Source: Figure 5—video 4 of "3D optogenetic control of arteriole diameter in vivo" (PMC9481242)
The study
The authors express the red-shifted opsin ReaChR in vascular mural cells of mice, stimulate chosen brain vessels with light through a cranial window, and follow vessel diameter by in vivo two-photon microscopy.

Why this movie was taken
It is a control. The mouse carries no opsin; its mural cells express only YFP (PDGFRβ-Cre x floxed YFP). The grey signal is most likely Texas Red-dextran filling the vessel lumen (the dye stated for the control figure). A spatial light modulator splits a pulsed ~1040 nm laser into four spots, in pairs on opposite sides of an artery at the two positions marked by red arrows. Each spot is scanned in a 12 µm spiral for 100 ms; total power ~200 mW. Shutters protect the detectors during stimulation, so a brief dark flash marks the light pulse. Single panel, about 258 x 258 µm (site data from a companion video). Imaging was usually 3.75 frames per second and videos play at 4x real time; no clock is printed.

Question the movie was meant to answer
What, if anything, happens to the artery's diameter and wall after the light pulse when no opsin is present, at the arrows and elsewhere?

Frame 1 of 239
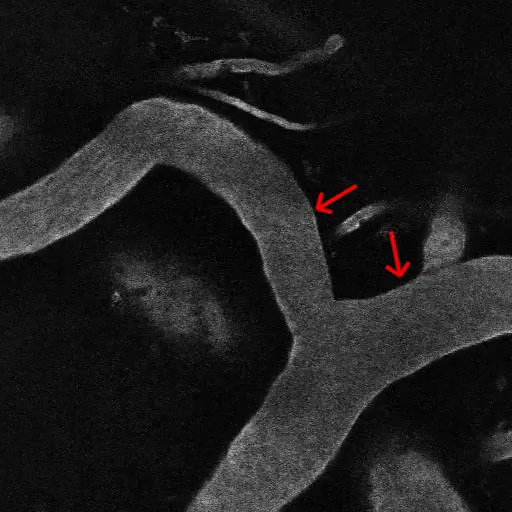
This is a branching artery, most likely on the brain surface, that sets local blood supply by changing its calibre. A ring-like coat of smooth muscle, the mural cells of an artery, surrounds the endothelium. When these cells depolarise, calcium enters through voltage-gated channels, myosin is activated and the lumen narrows; hyperpolarisation or falling calcium lets pressure widen it. In ReaChR-expressing mice, light supplies the depolarising current. Here the mural cells carry only YFP, so the pulse tests whether intense infrared light alone, through heating, direct calcium release or injury, can move or damage the wall.

The artery is open and apparently at resting tone. The presumed Texas Red-dextran fills the trunk and both daughter branches, roughly 30-45 µm wide, with no focal constriction at either arrowed site just beyond the fork. The dye stays within a sharp boundary, so there is no visible leak at baseline. The brighter rim along parts of the lumen is probably cell-poor plasma, since red cells exclude dextran and travel centrally. The muscle itself is not visible, so its behaviour must be read from the lumen edge. One frame cannot reveal spontaneous vasomotion, which later changes must be judged against.

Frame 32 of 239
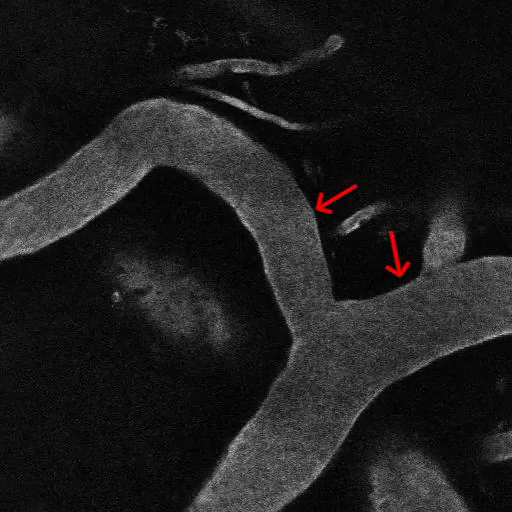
The artery holds a steady calibre over this stretch, about 4 s, since each acquired image is held for two movie frames at roughly 3.75 images per second. Both arrowed segments, the fork and the bend keep their width to within about 0.2 µm. The smooth muscle is therefore probably balancing pressure with a nearly constant tone, set by steady calcium entry and myosin activity.

At the bend the two lumen edges rock together by up to about 1 µm, at between one and two cycles per second. This is probably breathing moving the tissue, because contracting muscle would draw the edges together. Spontaneous vasomotion in brain arteries often cycles at around 0.1 Hz, so this span covers less than half a cycle and could miss a slow swing.

The dextran stays inside a sharp boundary, and the bright plasma-like rim persists, giving no sign of leak or wall injury. No light pulse has come yet, so this is baseline and says nothing about how the wall responds to light.

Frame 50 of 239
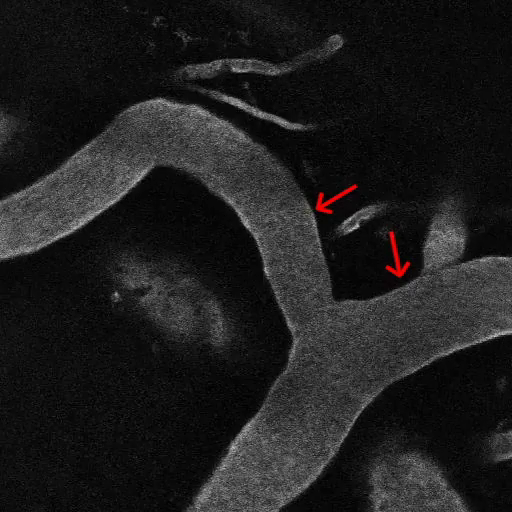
The artery is still holding its tone. Over these 2-3 s, both arrowed segments, the fork and the bend keep the same calibre to within about 0.2 µm, and the slight roughening of the inner lumen edge is no larger than frame-to-frame flicker. The smooth muscle is therefore probably neither gaining nor losing much force.

With the earlier stretch, the quiet record now spans about 7 s, still less than one cycle of a typical 0.1 Hz rhythm, so a slow vasomotor swing is not excluded.

Blood is still flowing through the capillary-sized vessel beside the outer curve of the bend. Two short dark gaps in its dextran appear together and shift about 5 µm along it between successive images, then are gone, as expected of blood cells, most likely red cells, travelling slowly for a moment. The dye stays inside the arterial wall. No light pulse has come yet, so this steadiness describes baseline.

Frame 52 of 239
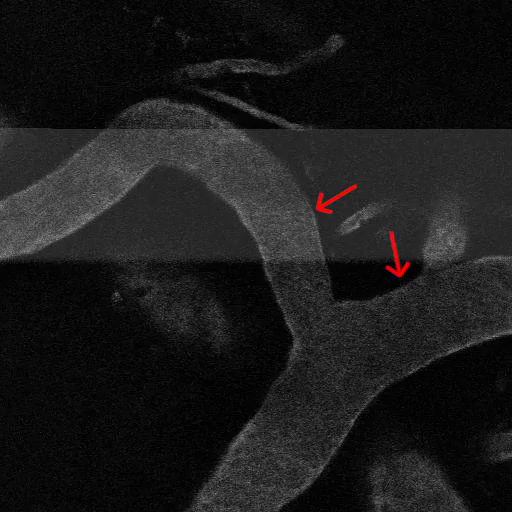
The light pulse very probably reaches the arterial wall now, and the muscle has not yet moved. The whole field dims by nearly 40%, which is what about 100 ms of shutter closure would remove from an image gathered over about 270 ms. A sharply bounded band of raised signal crosses vessel and tissue alike. That fits stray stimulation light, and not dextran leaking, since tissue beside the artery just outside the band stays dark.

Both arrowed segments and the fork keep the lumen edges they had about 0.3 s earlier. The pulse therefore has not triggered an abrupt contraction or wall rupture. Without opsin there is no light-gated current to depolarise the muscle, so any effect would have to come from heating, calcium release or injury. Calcium entry and myosin activation need time to narrow an artery, so the next seconds are the real test.

The preceding 7 s or so can now be treated as baseline, with a steady calibre against which any later change can be judged.

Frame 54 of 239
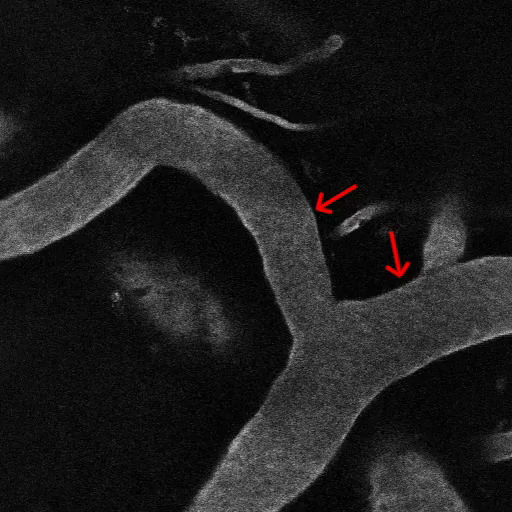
The artery comes through the pulse with its calibre unchanged, so the muscle has shown no fast response about 0.3 s later, in the first image after the light. The lumen edges at both arrowed segments, the fork and the bend lie within about 0.3 µm of their baseline places, with no local pinch or bulge.

The wall also still holds its contents. The raised band has vanished and the tissue between the branches is dark again, which supports stray light rather than escaped dextran. A hole burned through endothelium and muscle would probably leave a plume of dye beside an arrow, and none is visible. The dextran regaining its brightness throughout the vessels reflects the shutters reopening, not a change in blood.

This argues against immediate rupture or an abrupt contraction. It does not yet exclude slower effects, since heat- or injury-driven calcium release could take seconds to build force, and a small leak could take longer to show.

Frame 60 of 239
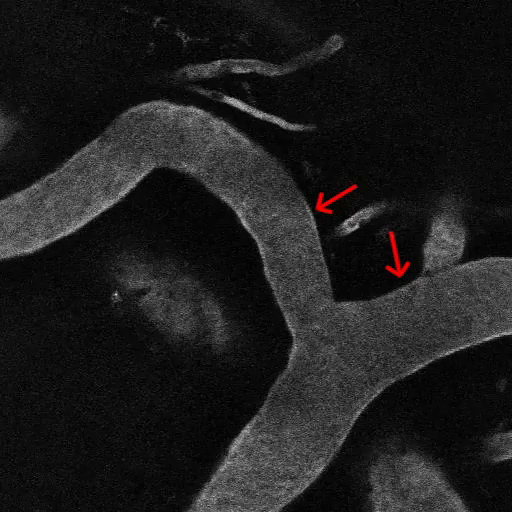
The artery still holds its tone about 1 s after the pulse. Both arrowed segments, the fork and the bend keep their calibre to within about 0.3 µm. At the bend both edges shift about 1 µm toward the inside of the curve together, as the breathing-like rocking did before the light, so the smooth muscle has not visibly gained or lost force. Depolarised arterial muscle typically takes one to several seconds to narrow the lumen, so this only begins to cover the expected response time. The dextran also stays inside the wall, with no plume or haze beside either arrow, which further weakens the case for a hole or a fast leak.

Flow has probably stopped in the capillary beside the bend. A dark gap appears in its dextran about half a second after the pulse and stays put, while on one side of it the dextran becomes evenly bright, as plasma would with no red cells passing. A lodged blood cell is the likeliest cause. Short capillary stalls also occur in healthy mouse cortex (PMC10495839), and this vessel lies tens of micrometres from the targeted spots. The close timing keeps a link with the light possible, though one event cannot show it.

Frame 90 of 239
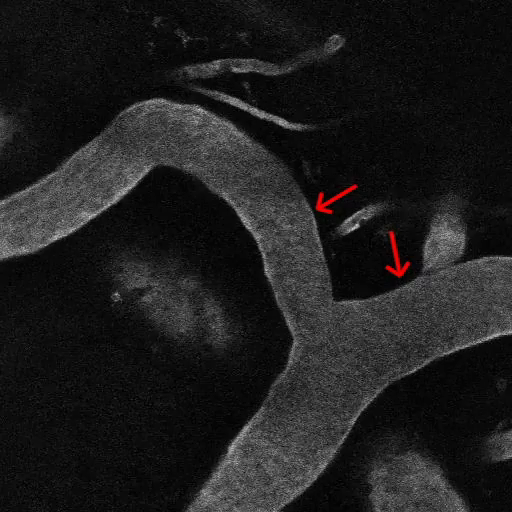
The artery keeps its tone through about 5 s after the pulse, the period in which a depolarised muscle coat would be expected to narrow the lumen. Both arrowed segments and the fork keep their calibre to within about 0.3 µm, under 1% of their width. At the bend, inner and outer edges move together by about 1 µm, which fits slight tissue motion rather than a change in muscle force. Without opsin, the light has probably not raised muscle calcium enough to drive visible contraction. The dextran stays sharply bounded, with no plume at either arrow, so a leak within seconds now also looks less likely.

In the capillary beside the bend, the dark gap, about 7 µm long, stays at one place for a stall of about 4 s in all, while the dextran on one side remains evenly bright. Then dextran refills the gap and a new dark gap passes farther along, so flow has probably resumed. This strengthens the reading of a lodged cell, perhaps a leukocyte or a few red cells. Most stalls in healthy mouse cortex are brief, under about 8 s (PMC10495839). Its start just after the pulse remains unexplained, but it freed itself without visible change in the artery.

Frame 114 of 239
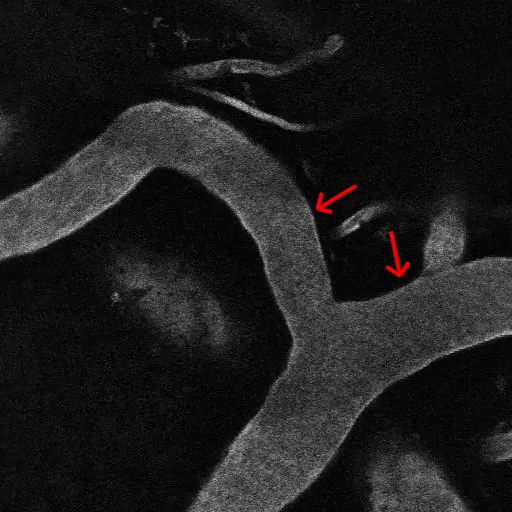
The artery is still holding its tone about 8 s after the pulse, so this wall without opsin shows no constriction or dilation. Both arrowed segments and the fork keep their calibre to within about 0.4 µm. At the bend, the outer and inner edges again shift together by about 1 µm, as the vessel would if the tissue moved slightly, whereas contracting muscle would bring them closer. A heat- or injury-driven calcium rise large enough to narrow the lumen is now less likely, although small calcium changes would be invisible here. The dextran also stays within the wall at both arrows.

The capillary beside the bend keeps flowing after its stall. Dextran fills the place where the gap lodged, and a brief dimmer stretch farther along comes and goes within an image or two, as passing blood cells would make it. The vessel stays fainter toward the crest of the bend, as it was before the light, probably because that end leaves the imaged plane.

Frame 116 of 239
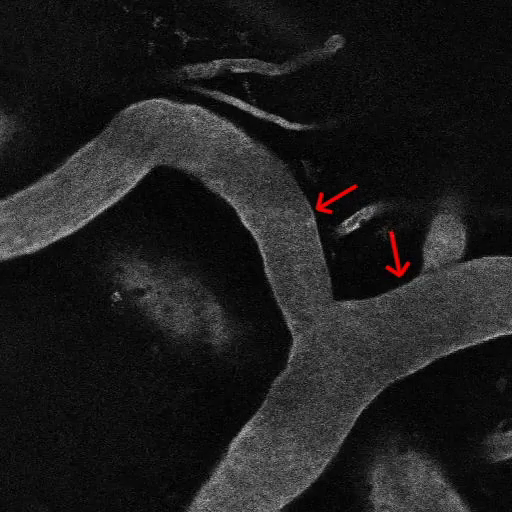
The artery keeps its tone between these two successive images, about 0.3 s apart and 8.5 s after the pulse. Both arrowed segments and the fork keep their calibre, and no dye appears outside the wall. At the bend, the outer and inner edges again move the same way by about 1 µm, leaving the lumen width unchanged. Such a quick shift without narrowing suggests that breathing, repeating between one and two times a second, moves the tissue. The fork moves much less, so the bend is probably freer to be displaced. Muscle force changes more slowly and would alter the width.

The capillary beside the bend shows only the usual flicker in its dextran, with no lodged cell. The short vessel between the arrows keeps its dark core. Its slight change of outline goes with the tissue shift, so it is not evidence of flow there.

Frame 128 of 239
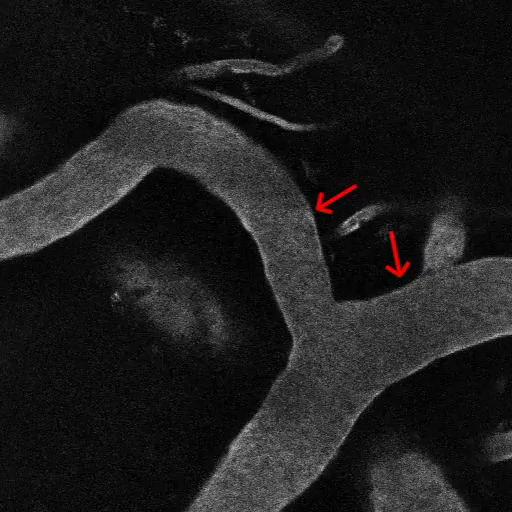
The artery still holds its tone about 10 s after the pulse. Over these 1-2 s, both arrowed segments and the fork keep their calibre, and at the bend the outer and inner edges again shift together by about 1 µm, as in tissue motion. The quiet period after the light is now longer than the baseline and spans about one cycle of a typical 0.1 Hz vasomotor rhythm. The muscle has therefore neither contracted visibly nor begun a large oscillation, which further weakens the case for a delayed heat- or injury-driven response. The dextran also remains inside the wall at both arrows.

Along the outer curve of the bend, the plasma-like rim looks patchier at the end. This may reflect red cells moving close to the wall, but it is too brief to count as a wall change. In the capillary beside the bend, a small dark gap appears and shifts along the vessel before leaving it, so blood cells are still passing.

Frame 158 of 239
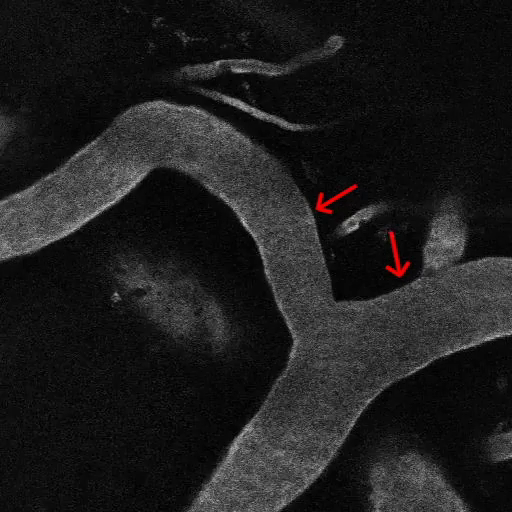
The artery keeps its tone for another 4 s, to about 14 s after the pulse. Both arrowed segments and the fork hold their calibre to within about 0.4 µm, roughly 1% of their width. At the bend, the outer and inner edges keep rocking together by up to about 1 µm, so the tissue is shifting slightly and the muscle is not shortening. The quiet period after the light is now about twice the baseline, long enough for a constriction building over several seconds to have shown itself. Without opsin, the light has probably not shifted muscle calcium or myosin activity enough to alter the lumen. Small calcium changes and subtle endothelial injury would still be invisible here.

The dextran remains inside the wall at both arrows, with no haze building beside them, which further weakens the case for a slow leak. The patchy rim along the outer bend varies from moment to moment without progressing, consistent with red cells passing near the wall and not with wall damage.

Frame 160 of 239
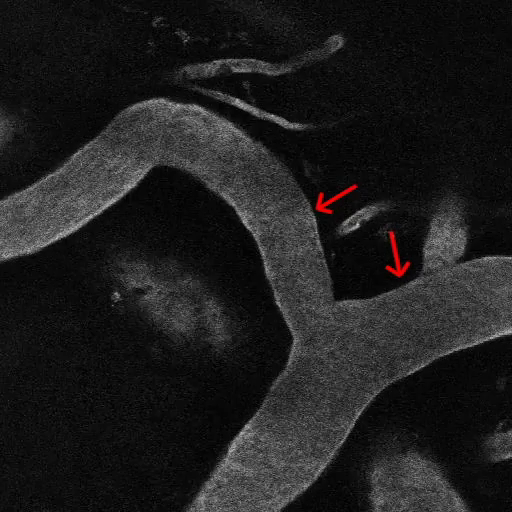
The artery keeps its tone between these two successive images, about 0.3 s apart and 14 s after the pulse. Both arrowed segments and the fork hold their calibre. At the bend, the inner and outer edges move the same way by about 1 µm while the fork barely shifts, and the thin vessels nearby move slightly with them. This again fits a breathing-driven tissue movement, since shortening muscle would draw the two edges together. The blurred vessel inside the bend also changes its pattern a little, mostly as a result of this movement.

In the capillary beside the bend, a stretch of dextran just arrowward of the earlier stall site dims. It is probably one or more blood cells entering slowly, but it is less dark than the lodged cell was. No dextran appears outside the wall at either arrow.

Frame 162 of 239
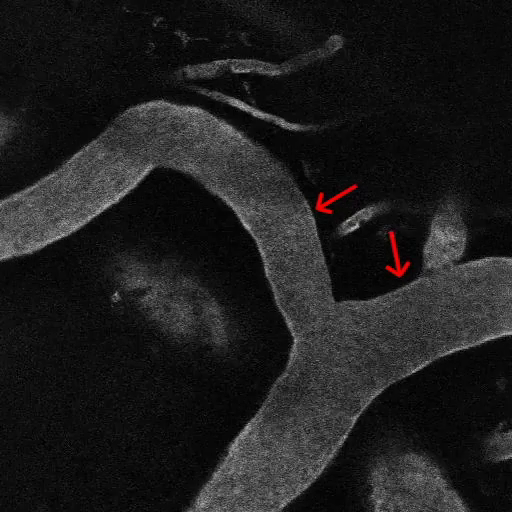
The artery shows no change in tone between these two successive images, about 15 s after the pulse. Both arrowed segments and the fork keep their calibre, and no dextran appears beside either arrow. From the crest of the bend to the limb leading to the first arrow, the outer and inner edges both shift toward the inside of the bend by similar amounts, up to about 1 µm, reversing the shift of 0.3 s earlier. The thin vessels move slightly too, so breathing-driven tissue motion remains the best reading, with no sign of muscle shortening.

In the capillary beside the bend, the dimmer stretch persists close to where it was. Blood cells are probably moving slowly there, without the full dark gap and evenly bright dextran of the earlier stall. The short vessel between the arrows changes its outline slightly with the tissue motion, which says nothing about its flow.

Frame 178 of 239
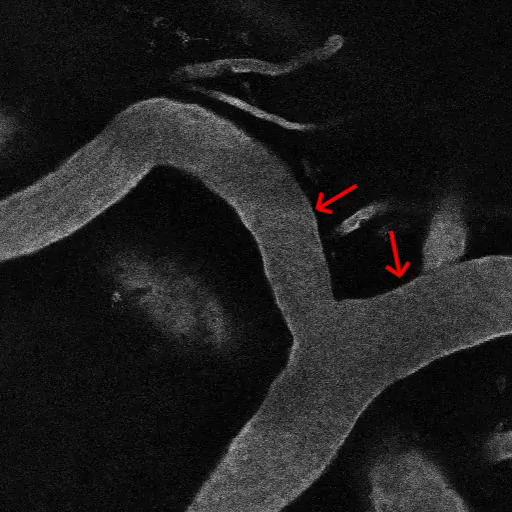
The artery keeps its tone to about 17 s after the pulse, so over these 2 s the muscle still shows no delayed response. Both arrowed segments and the fork hold their calibre, and no dextran appears beside either arrow. At the crest of the bend, the outer and inner edges both move outward by about 1 µm, and the thin vessels beside it move the same way, so tissue motion remains the best reading. The lengthwise streaks within the far limb of the bend probably reflect red cells and plasma moving in layers, not a change in the wall.

In the capillary beside the bend, the dimmer stretch reaches the earlier stall site and then clears within about half a second, and dextran fills the vessel again. A feature that travels and disappears is better explained by slow blood cells than by a fixed bulge of the endothelium.

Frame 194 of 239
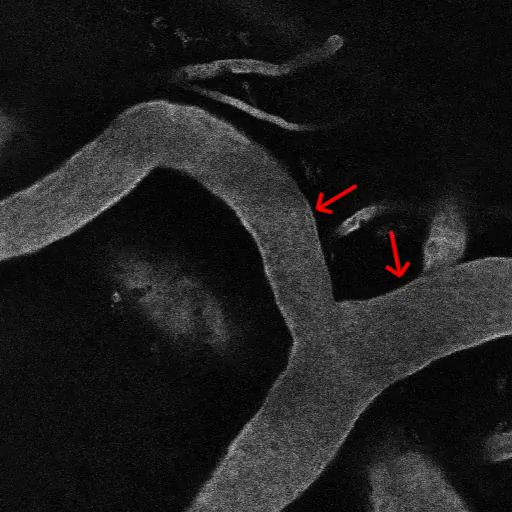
The artery keeps its tone to about 19 s after the pulse, so this muscle without opsin still shows no delayed constriction or dilation. Both arrowed segments hold their calibre to within about 0.4 µm, and no dextran gathers outside the wall beside them. At the bend, the outer and inner edges both shift about 1 µm toward the inside of the curve, and the fork shifts slightly the same way, so the tissue has moved within its breathing-like cycle. The short vessel between the arrows and a faint side branch near the thin vessels change slightly as well, which suggests a small change in depth with each movement.

In the capillary beside the bend, a dark gap passes through partway along these 2 s and is gone about half a second later, so blood cells are still moving. The place of the earlier stall stays filled with dextran.

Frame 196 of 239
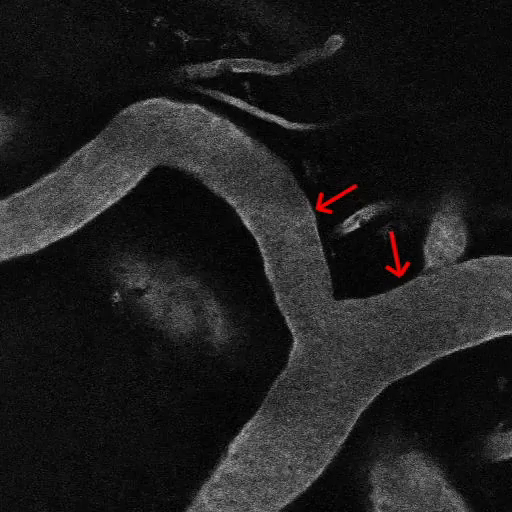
The artery keeps its tone between these two successive images, about 19 s after the pulse. Both arrowed segments hold their calibre and no dextran appears outside the wall beside them. At the crest of the bend the outer and inner edges both move outward by about 1 µm, leaving the width unchanged, while the fork and the thin vessels shift the same way by less. Shared movement this quick fits breathing-driven tissue motion and leaves no relaxation of the muscle to explain.

The short vessel between the arrows shows a slightly changed outline, and the faint side branch near the thin vessels fades, so the tissue has probably also moved a little in depth. The capillary beside the bend stays filled with dextran through this shift, with no lodged cell.

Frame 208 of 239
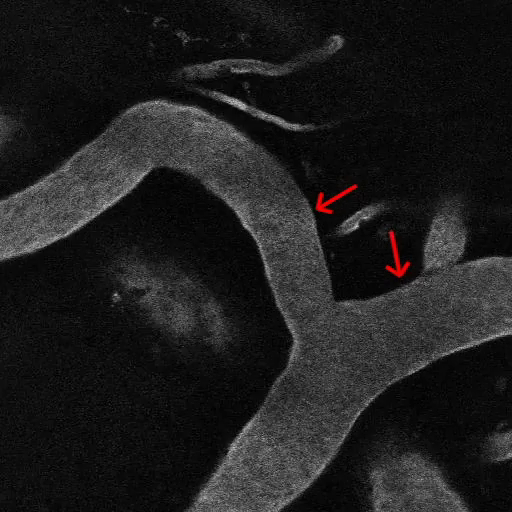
The artery keeps its tone to about 21 s after the pulse, so the muscle without opsin still shows no delayed constriction or dilation. Both arrowed segments hold their calibre, and no dextran collects outside the wall beside them. At the crest of the bend, the outer and inner edges settle back together by about 1 µm, with the fork following slightly. Over these 1-2 s the bend passes through more than one such cycle and its width does not change, which supports tissue motion over any change in muscle force.

The short vessel between the arrows and the faint structures near the thin vessels change slightly with the movement, so the tissue has probably shifted in depth again. In the capillary beside the bend, the dextran is brighter on one side of a soft step partway along than on the other. Because no dark gap lodges there, passing blood cells are the likelier reason.

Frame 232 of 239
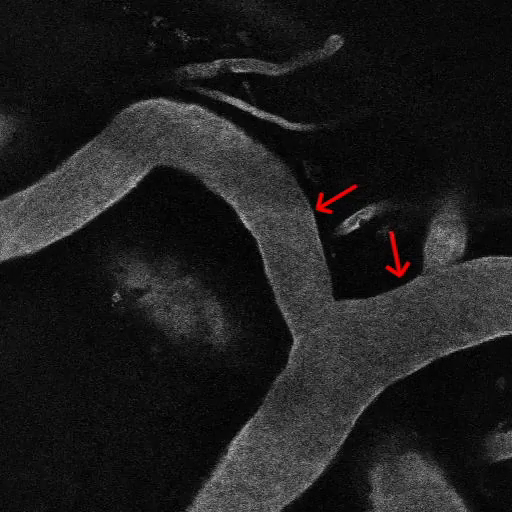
The artery reaches about 24 s after the pulse with its tone unchanged. Over these 3 s or so, both arrowed segments and the fork hold their calibre to within about 0.4 µm. At the bend, the outer and inner edges move outward together by a little under 1 µm, along with the thin vessels beside it, so the tissue shifted and the muscle did not shorten.

The wall still retains the dextran beside both arrows. The quiet period is now more than three times the baseline, so in this artery the light alone, without opsin, has probably not raised muscle calcium enough to constrict it or opened a large leak. Changes below about half a micrometre, small calcium signals and later injury would escape this view.

In the capillary beside the bend, dark gaps again pass within an image or two and leave it filled with dextran, so blood cells are probably still moving there and the earlier stall has not returned.

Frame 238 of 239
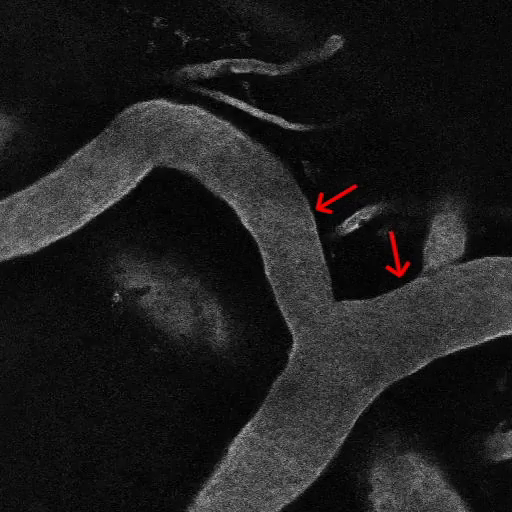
The artery ends the record at its starting tone, about 25 s after the pulse. Over this last 0.8 s, both arrowed segments and the fork hold their calibre. At the bend, the outer and inner edges settle inward together by about half a micrometre, as in the earlier tissue shifts, so the muscle has not visibly shortened or relaxed. No dextran collects outside the wall beside either arrow.

Without opsin, the light therefore probably gave these mural cells no depolarisation, and not enough heating or injury, to move the wall visibly at this power. In a companion recording of the same field, also without opsin but at about 265 mW, the artery began to narrow within about 1 s and lost 5-18% of its width, so light alone can constrict it when strong enough. The present result supports attributing constriction in ReaChR mice to the opsin only at comparable power, and one artery cannot exclude sub-micrometre, calcium-only or later effects.

The short vessel between the arrows and the blurred vessel inside the bend keep their patterns apart from slight changes with tissue motion. The capillary beside the bend remains filled with dextran.

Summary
Smooth muscle around this branching brain artery sets its calibre by balancing calcium-driven myosin force against blood pressure. The presumed Texas Red-dextran shows only the lumen, so muscle tone is read from the lumen edge. Each acquired image is held for two movie frames, so at 3.75 images per second the record lasts about 32 s. The artery held its tone for about 7 s of baseline. At frame 52 the field dimmed by nearly 40% and a bright band crossed vessel and tissue, very probably marking the 100 ms light pulse.

About 0.3 s later (frame 54), the dextran signal was back, with no pinch, bulge or plume. The artery kept its calibre through the next seconds, when depolarised muscle would be expected to narrow it, and on to frame 238, about 25 s after the pulse. Mean widths stayed within about 0.4 µm (roughly 1%) of baseline. At the bend, both edges rocked together by about 1 µm at around 1.7 cycles per second, as breathing would move the tissue. A capillary beside the bend stalled for about 4 s, starting half a second after the pulse, and then flowed again.

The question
At both arrows, the fork and the bend, the artery showed no visible constriction or dilation after the light, and its wall retained the dextran. Frame 52 marks the pulse; frames 54 and 60 show no early effect, and frames 90, 128, 194 and 238 no delayed one.

The movie answers clearly for diameter changes above about half a micrometre, and for gross leakage, in this artery over about 25 s. It answers only partly for the wall itself, because the muscle and endothelium are not visible. Calcium signals without contraction, subtle injury and later effects would be missed. A companion recording of the same field at about 265 mW, also without opsin, shows the artery narrowing by 5-18%, beginning within about 1 s. Light alone can therefore constrict it, and this result supports an opsin requirement only near 200 mW. It needs matched ReaChR arteries and more animals.

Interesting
1. A capillary beside the bend stalled about half a second after the pulse (frames 56 to about 86). A dark gap about 7 µm long stayed put while dextran on one side became evenly bright, then cleared. A lodged leukocyte or a few red cells fits best. Brief stalls occur in healthy mouse cortex, about 13% of capillaries over 10 min and mostly under 8 s (PMC10495839), so coincidence is possible. Stray heating or a flow disturbance from the light is the alternative. I am confident of the stall and unsure of its cause. Repeated pulses and sham pulses with labelled leukocytes would separate these.

2. The artery shows no obvious vasomotion over 32 s, about three cycles of a 0.1 Hz rhythm; the mean width varied by less than 1%. Its muscle may be unusually steady, perhaps because of anaesthesia if it was used; volatile anaesthetics dilate cortical arterioles and lower mural-cell calcium (PMC11568297). The rhythm may also be too slow to see here. I am confident there was no large swing, but unsure why. Longer diameter and muscle-calcium recordings across arousal or anaesthetic states would test this.

3. Small bright bodies persist outside the clear vessel outlines, near the thin vessels and beside the blurred vessel inside the bend. They precede the pulse, so it did not create them. They could be perivascular macrophages holding dextran, autofluorescent material or out-of-plane vessel segments. My confidence is low. Imaging before dye injection, z-stacks and CD206 labelling would help.

